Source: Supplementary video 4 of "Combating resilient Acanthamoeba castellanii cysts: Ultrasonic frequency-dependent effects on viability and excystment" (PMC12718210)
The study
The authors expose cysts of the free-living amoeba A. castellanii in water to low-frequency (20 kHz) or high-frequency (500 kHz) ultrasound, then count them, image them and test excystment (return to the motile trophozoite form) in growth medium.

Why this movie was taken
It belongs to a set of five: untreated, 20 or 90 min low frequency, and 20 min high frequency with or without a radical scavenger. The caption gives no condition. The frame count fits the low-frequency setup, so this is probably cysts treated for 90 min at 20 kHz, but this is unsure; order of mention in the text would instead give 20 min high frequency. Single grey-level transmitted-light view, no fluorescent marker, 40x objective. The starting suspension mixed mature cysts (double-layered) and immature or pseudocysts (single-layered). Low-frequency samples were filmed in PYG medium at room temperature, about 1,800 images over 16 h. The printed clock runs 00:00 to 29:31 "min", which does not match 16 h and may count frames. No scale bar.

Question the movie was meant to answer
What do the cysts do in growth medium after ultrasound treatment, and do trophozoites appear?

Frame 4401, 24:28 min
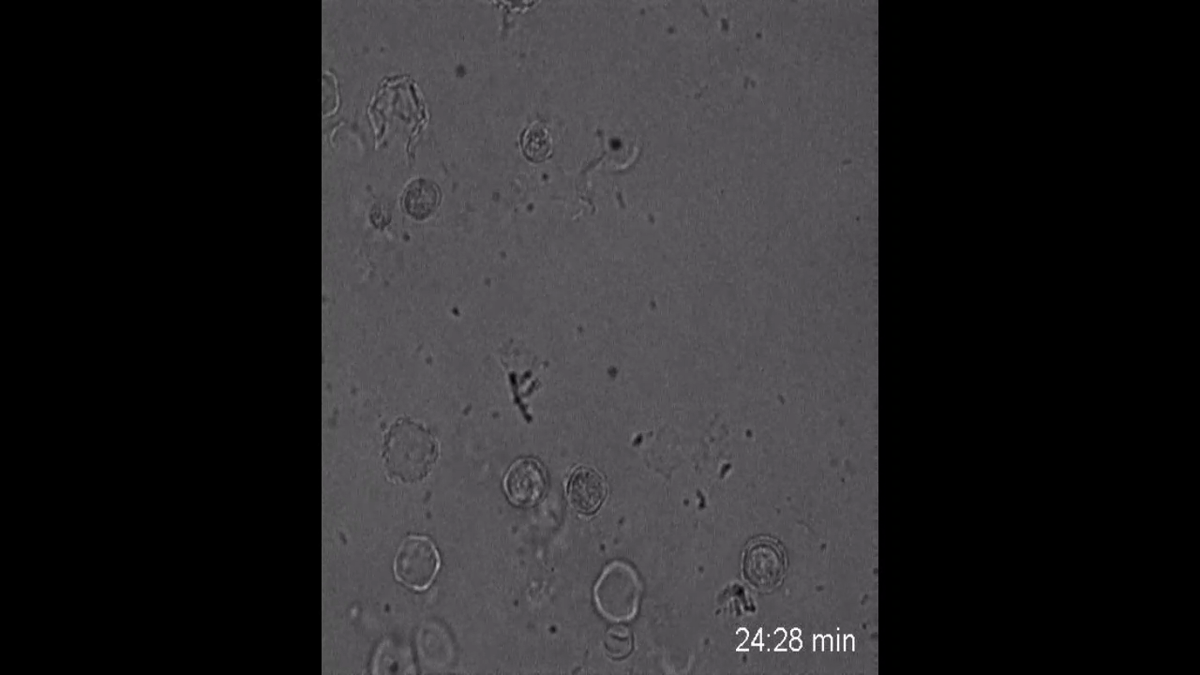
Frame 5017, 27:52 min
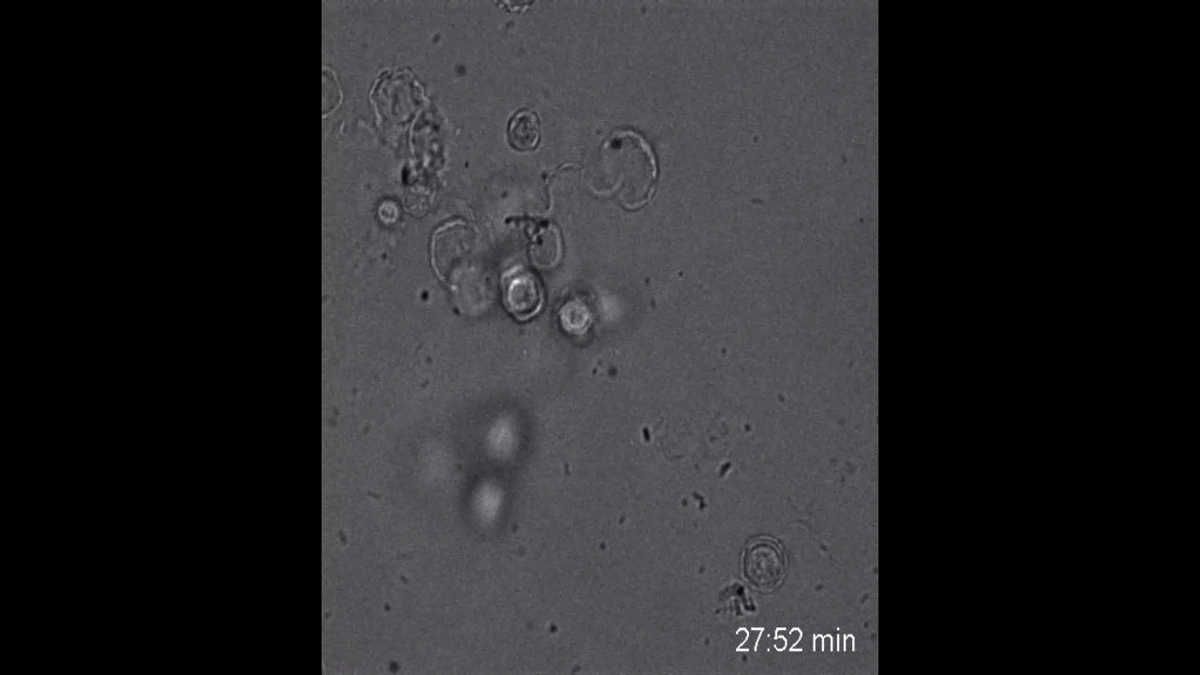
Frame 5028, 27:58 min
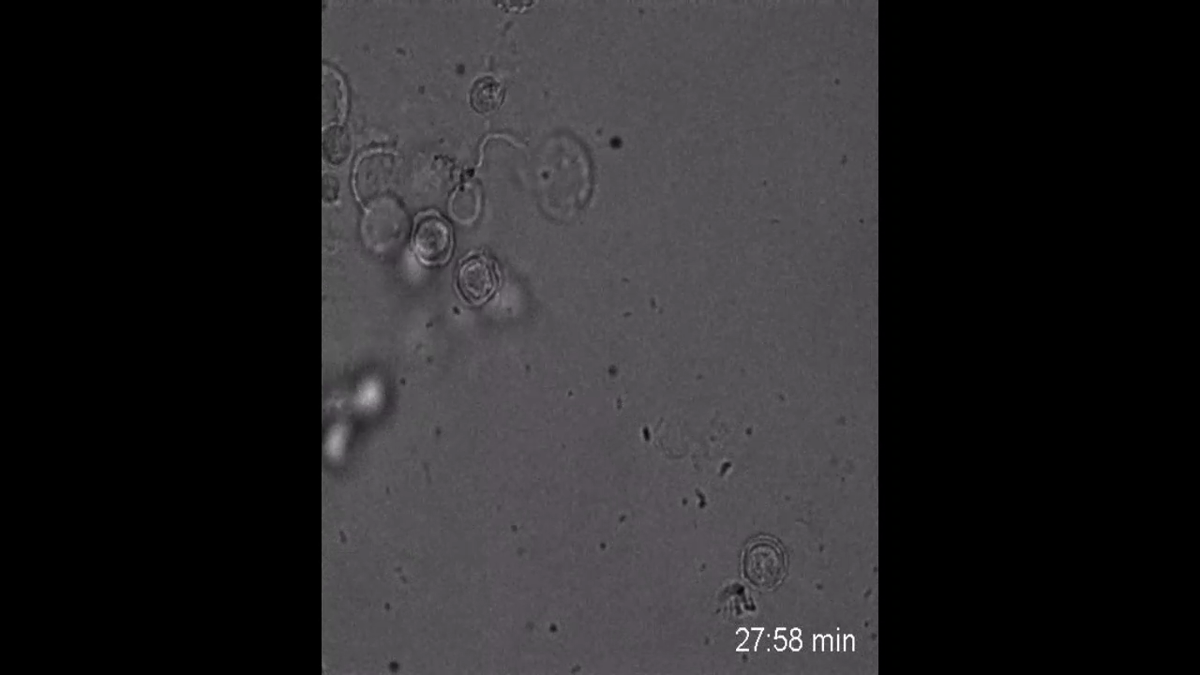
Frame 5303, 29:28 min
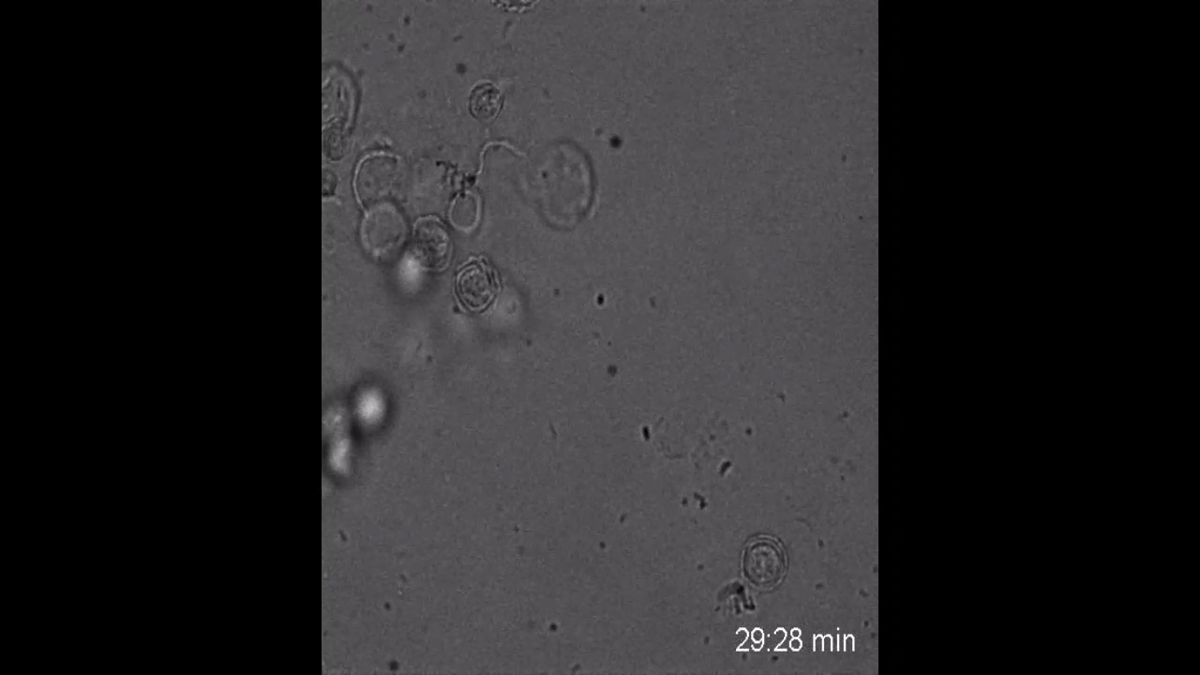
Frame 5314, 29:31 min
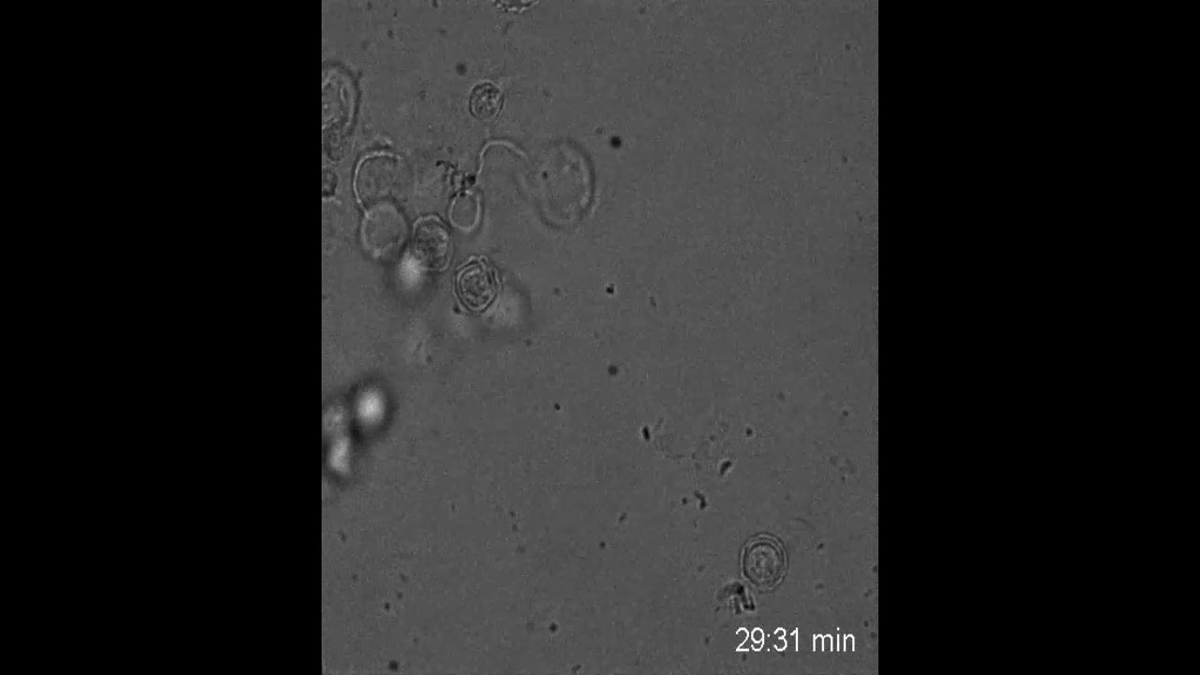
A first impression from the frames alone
Towing peels off a connected raft that includes cysts and walls the amoeba was not seen to touch. Frames and notes: the trophozoite reached the curved strip, branched clump and ragged ghost. Yet the paired cysts and the walls beyond them also left their places, moved the same way over several diameters, overshot, partly recoiled and settled by about 28:13. These bodies had held fixed positions for the whole preceding recording with no visible link. The double-walled cyst, its dark clump and the faint ghost with specks did not move. Inference: a transparent, sticky, elastic film or thread network, perhaps shed wall polysaccharide, leaked cell material, bacterial matrix or an amoeba trail, joined part of the field into one mechanical unit with a definite border. If so, cysts that look separate may be dispersed in groups. Drag from the wake of the towed mass is the main alternative, but it fits the recoil and the sharp border less well.

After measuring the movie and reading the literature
Crawling amoeba tows a chain of stuck cysts
In one movie of ultrasound-study cysts, an amoeba dragged away a cluster of cysts and empty walls, of which three were not seen to be touched by it in images taken probably minutes apart, most likely because the bodies were stuck to one another.

What could not be tested comes first. There is no stain, no faster imaging to exclude brief contacts, no labelled untreated control, and free specks cannot be followed at this interval. A test for hidden coupling before the event was run and was uninformative.

The event itself is real, and seen once. A granular trophozoite enters near frame 4906, unfolds an empty wall, collects a branched clump and pushes into a ragged ghost by 4969. From 4978 to 5023 empty walls, cysts and blurred bodies sweep up, then left, over several cyst diameters. Control objects stay within a pixel or two, so the stage did not move. Of 8 named bodies that moved, 5 touched or nearly touched the amoeba; 3 were not seen to (cyst B, the second wall, the small upper cyst).

Two details of the original are wrong or too strong. The right-hand ghost did move, by under ten pixels, and stayed there. Recoil is modest: 7 of 7 patches sink 4-12 px after frame 5032, but not in step, and three creep up again.

The best reading is adhesion between bodies. Cyst B and the second wall, about 85 and 185 px from the amoeba, shift in the same interval as cyst A. A hazy wall lapped both cysts beforehand, and a thin line joins the small cyst to the looped wall afterwards. All 9 tracked specks kept their places, which argues against a film lifting everything; yet other specks on that side are gone afterwards and were not tracked.

In mmc5 a cyst follows a dragged clump by about 50 px with the amoeba about 100 px away, then returns most of the way, while two tracked neighbours end in place. That is one cyst, not a raft. mmc1 also shows cyst carrying; sampled frames of mmc2 and mmc3 show none.

The main rival is the amoeba's own threads. Earlier in this movie long strands join cell bodies, one thread reaches a large cyst, and the corner is then cleared. Wake is unlikely for a slow crawler (inference).

The paper reports and shows static clumping, not towing. Amoeboid cargo dragging and cyst clumping are known. What remains new is one amoeba relocating a stuck group of cysts, with partial return. The link material, and any role of ultrasound, are untested.

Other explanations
(a) The amoeba's own long strands, or contacts missed between images: about 0.22, and may add to the main explanation. FOR: in this movie at 1567-1630 strands 100-200 px long join cell bodies, and at 1639 a thread about 100 px long runs from the amoeba to the large cyst; by 1657 that cyst, two others and a clump have gone. AGAINST: no such strand is seen to B, the second wall or the small cyst, and in mmc5 the cyst returned once the clump left.
(b) Wake or drag: about 0.06. Steps of 3 clock units read as h:min match 'every three minutes'; slow crawling leaves no lasting flow (inference). Adherent specks alone cannot exclude flow, since they may be glued down, and the vanished specks were not tracked.
(c) Convective drift of loosened bodies: about 0.07. Cysts drift without an amoeba early in mmc5; here motion follows the amoeba and stops after it leaves.
(d) Stage shift or splice: excluded by fixed controls.

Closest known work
Nearest opened: PMC6364505 (passages): Dictyostelium drags beads by unspecific adhesion, several small ones at once; same cargo principle, but beads, no cyst raft, no links between cargo described in the passages read.
PMC12718210 (opened): same experiment; static clumping reported, towing not.
PMC9806144 (passages): Acanthamoeba cysts commonly seen as clumps, mechanism little studied; no towing in passages read.
PMC6336878 (passages): virus-infected Acanthamoeba aggregate, mannose-receptor linked; cells, not cysts.
Abstract only, not opened: PMC7374626 (stretchy cytokinesis with cytosolic bridges, resembles frames 1567-1630); PMC6541295 (abundant cyst wall lectins, a possible glue, untested); PMC12626805 (motility time-lapse).
Left as new: one amoeba relocating a stuck group of Acanthamoeba cysts and walls with partial return, seen once, plus a one-cyst case in mmc5.

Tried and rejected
Stage or splice artefact: rejected. Pre-event jitter coupling: came out uninformative. Template matching of moving bodies through focus change mostly failed at event frames (r often below 0.4), so those positions are by eye. Search for a film or threads before the event: only a hazy wall touching A and B, no continuous film. Free-speck flow test: not possible at this interval. 'All specks stayed' was dropped: several left-side specks are gone afterwards. Movie condition unresolved: the three-unit step fits the high-frequency Methods as h:min, while about 1,771 counts fits the low-frequency Methods as an image count.

